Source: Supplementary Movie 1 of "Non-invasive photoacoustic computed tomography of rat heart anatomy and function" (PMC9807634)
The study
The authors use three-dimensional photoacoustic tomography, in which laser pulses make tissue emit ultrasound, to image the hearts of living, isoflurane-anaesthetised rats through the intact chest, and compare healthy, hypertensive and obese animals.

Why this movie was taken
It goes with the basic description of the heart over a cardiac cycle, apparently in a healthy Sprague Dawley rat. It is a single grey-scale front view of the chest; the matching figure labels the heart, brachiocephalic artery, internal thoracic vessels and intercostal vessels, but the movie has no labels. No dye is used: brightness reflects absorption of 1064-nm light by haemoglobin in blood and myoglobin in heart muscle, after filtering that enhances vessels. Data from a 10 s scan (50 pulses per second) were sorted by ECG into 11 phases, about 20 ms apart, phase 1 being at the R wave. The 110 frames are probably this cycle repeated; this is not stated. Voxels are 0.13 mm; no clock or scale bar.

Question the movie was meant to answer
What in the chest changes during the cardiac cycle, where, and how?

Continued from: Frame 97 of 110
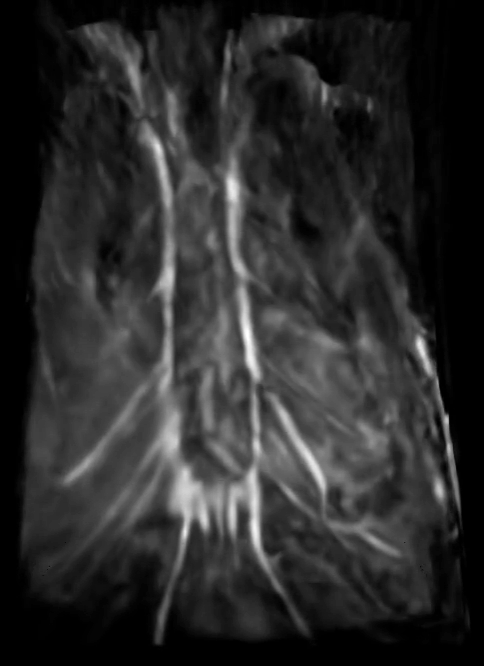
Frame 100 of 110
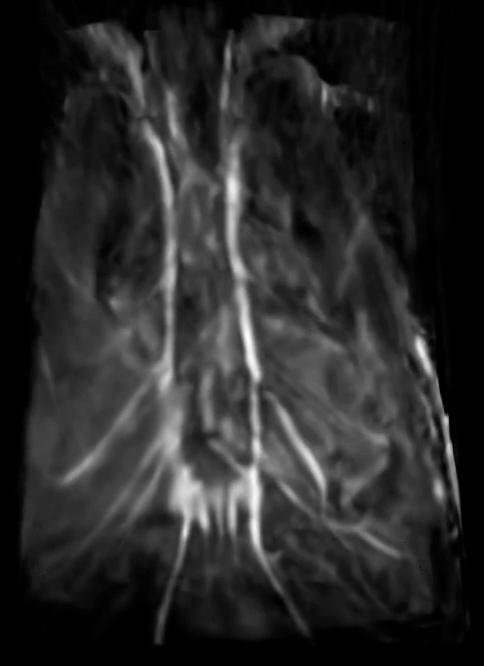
The ventricles probably complete most of their shortening, and the change slows as they near the end of contraction. Wall signal behind the left ribs falls mainly over frames 97–99. The rounded dark zone toward the left border is clear by frame 99, and the apical smear is reduced to a sharply bent rim. Frame 100 adds little, as expected of muscle approaching its shortest state, although two frames per phase would also give such pauses. The rim stays almost in place, so thickening, twisting or sinking deeper again fits better than simple inward shrinkage, although the basal border does slip slightly toward the apex.

On the animal's right, a spot headward of the earlier one sharpens and tissue below it gains definition, consistent with atrial refilling or base descent. The midline neck vessel brightens while it thins.

The right internal thoracic vessel brightens at its large lower branch as the neighbouring tissue brightens, while a small branch nearer the head fades. Neighbouring points on one vessel changing in opposite directions cannot both follow arterial filling; local overlap or filtering is likelier here.

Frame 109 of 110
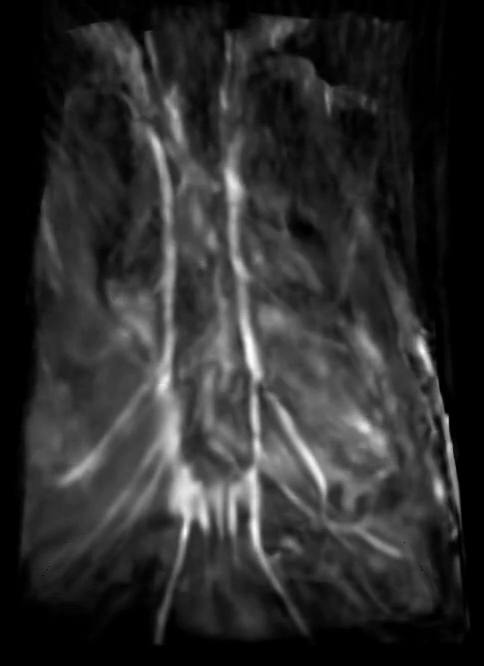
The ventricles probably pass from a sustained contracted state into relaxation and refilling, with the left border changing first near the base and last in bulk. Around frame 103 the rounded dark zone and bent apical rim are at their sharpest, while the basal end of the left border has begun to brighten. Over frames 105–107 the dark zone fades and the rim opens into a smooth curve. Bright, streaky wall returns only by frame 109, as lengthening muscle untwists or moves toward the chest.

On the animal's right, the presumed atrial patch broadens from frame 105 and is largest at frame 109, probably still receiving venous blood. The intercostal branches stay put.

The 110 frames fit five replays of one 22-frame cycle, so the repeats add no independent beats. They show a regional reshaping of the heart behind a nearly fixed chest wall; because ejection, wall rotation and depth all alter brightness, this view cannot give chamber volumes.

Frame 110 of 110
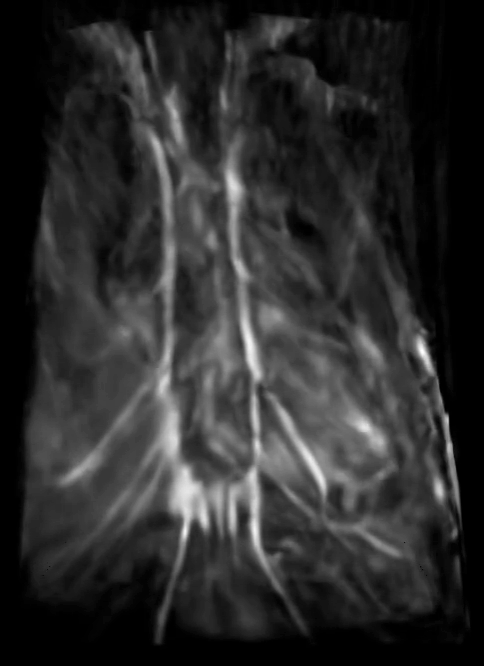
The heart's base, probably atrial, starts to give up signal while the ventricles take on more, as expected when the atria push the last blood through open valves. In this one step, the presumed right-atrial patch goes from a broad glow to a fainter remnant, and mottled tissue toward the left base dims. The left-border patch enlarges slightly and the apical rim becomes better defined, while the dark gap beyond it grows a little instead of filling. The wedge beside the left internal thoracic vessel also becomes brighter and more compact. Basal loss and ventricular gain appear together here, so the base-first order I read at frames 67–69 is less secure; tilting or sliding of the whole heart remains possible.

The right internal thoracic vessel dims at its branch without moving, again coinciding with the loss of neighbouring atrial signal.

The partial fade probably blends two phases, as at frame 44, so it does not give the speed of atrial emptying. The movie ends just before the ventricles look fullest.

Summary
A rat's heart fills and ejects by reshaping its walls behind a nearly fixed chest wall, with haemoglobin and myoglobin supplying the contrast. The 110 frames are five replays of one 22-frame ECG-averaged cycle, two frames per phase with every second frame a blend; the first three frames are one held image. If the loop starts at the R wave, each frame is about 10 ms of a roughly 220 ms beat.

On that scale, the ventricles brighten to a peak at about 40 ms, then lose signal until about 120 ms (frames 27–35), as contracting, ejecting muscle might. A rounded dark zone and a bent apical rim mark the contracted state, which lasts to about 140 ms. The basal border of the ventricle meanwhile slides slightly toward a nearly stationary apex. The rim then opens, and bright wall returns by about 200 ms (frames 39–43, 83–87). A patch on the animal's right, perhaps right atrium, starts to brighten during ejection, broadens during recovery and collapses at about 200–230 ms, 30–60 ms before the ventricles peak. That is the right order for an atrial push, but late against the nominal R wave (rat PR is about 49 ms, PMC13659044), so the loop may start somewhat before the true R wave, or the patch may be something else.

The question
The movie answers this partly. Where the change happens is clear: ventricular tissue behind the left ribs and lower breastbone, and tissue at the heart's base, change with the cycle, while internal thoracic and intercostal vessels hold position. Frames 27, 31, 56 and 87 show ventricles fullest, dimming, contracted and recovering; frames 87–91 show the basal patch fading as the wedge beside the left internal thoracic vessel brightens. How is less clear: in this view brightness could follow blood content, wall rotation, depth or vessel filtering. The paper's side-view movie helps. Its bright blood pool at the front of the heart is largest at frames 4–5 and smallest at 13–16 of the same 22-frame loop, and the pool's front edge draws back from the chest wall as it shrinks, so emptying and increasing depth probably both contribute. Chamber volumes, exact timing and beat-to-beat variation cannot be read from one unlabelled, averaged view.

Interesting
First, the apical wall fades almost in place while the base slides toward it, and on recovery the rim opens before brightness returns (frames 83–87). This could reflect lengthwise shortening, twisting and untwisting together. In the paper's movie through the aorta, the aortic root also moves toward the apex as the ventricles contract while the neck artery stays, which supports base descent. I am moderately sure of the sequence, less of the share of each cause. Tracking the wall in the 3D data against tagged MRI would test it.

Second, the right-sided basal patch grows while the ventricles recover, then collapses (frames 87–91, 110). The right internal thoracic vessel in front of it brightens and dims with the nearby tissue, so overlap can change a vessel's apparent signal without any change in its blood. The patch could be right atrium emptying, or the heart's base moving out of view. The pattern is clear; the identity is uncertain. ECG-gated ultrasound of the atrium and base would separate these, and a raw ECG trace would check the timing.

Third, the midline neck vessel, in the place expected of the brachiocephalic artery, is beaded when the ventricles are full and a thin, bright, continuous line when they are contracted (frames 47, 56, 91, 100). It is about a quarter narrower in the contracted state, so it does not show an artery distending with ejection, and in the aortic movie the brachiocephalic artery stays continuous throughout. Movement or vessel filtering probably makes the beads. Unfiltered cross-sections with simultaneous arterial pressure would show any real pulse in calibre.

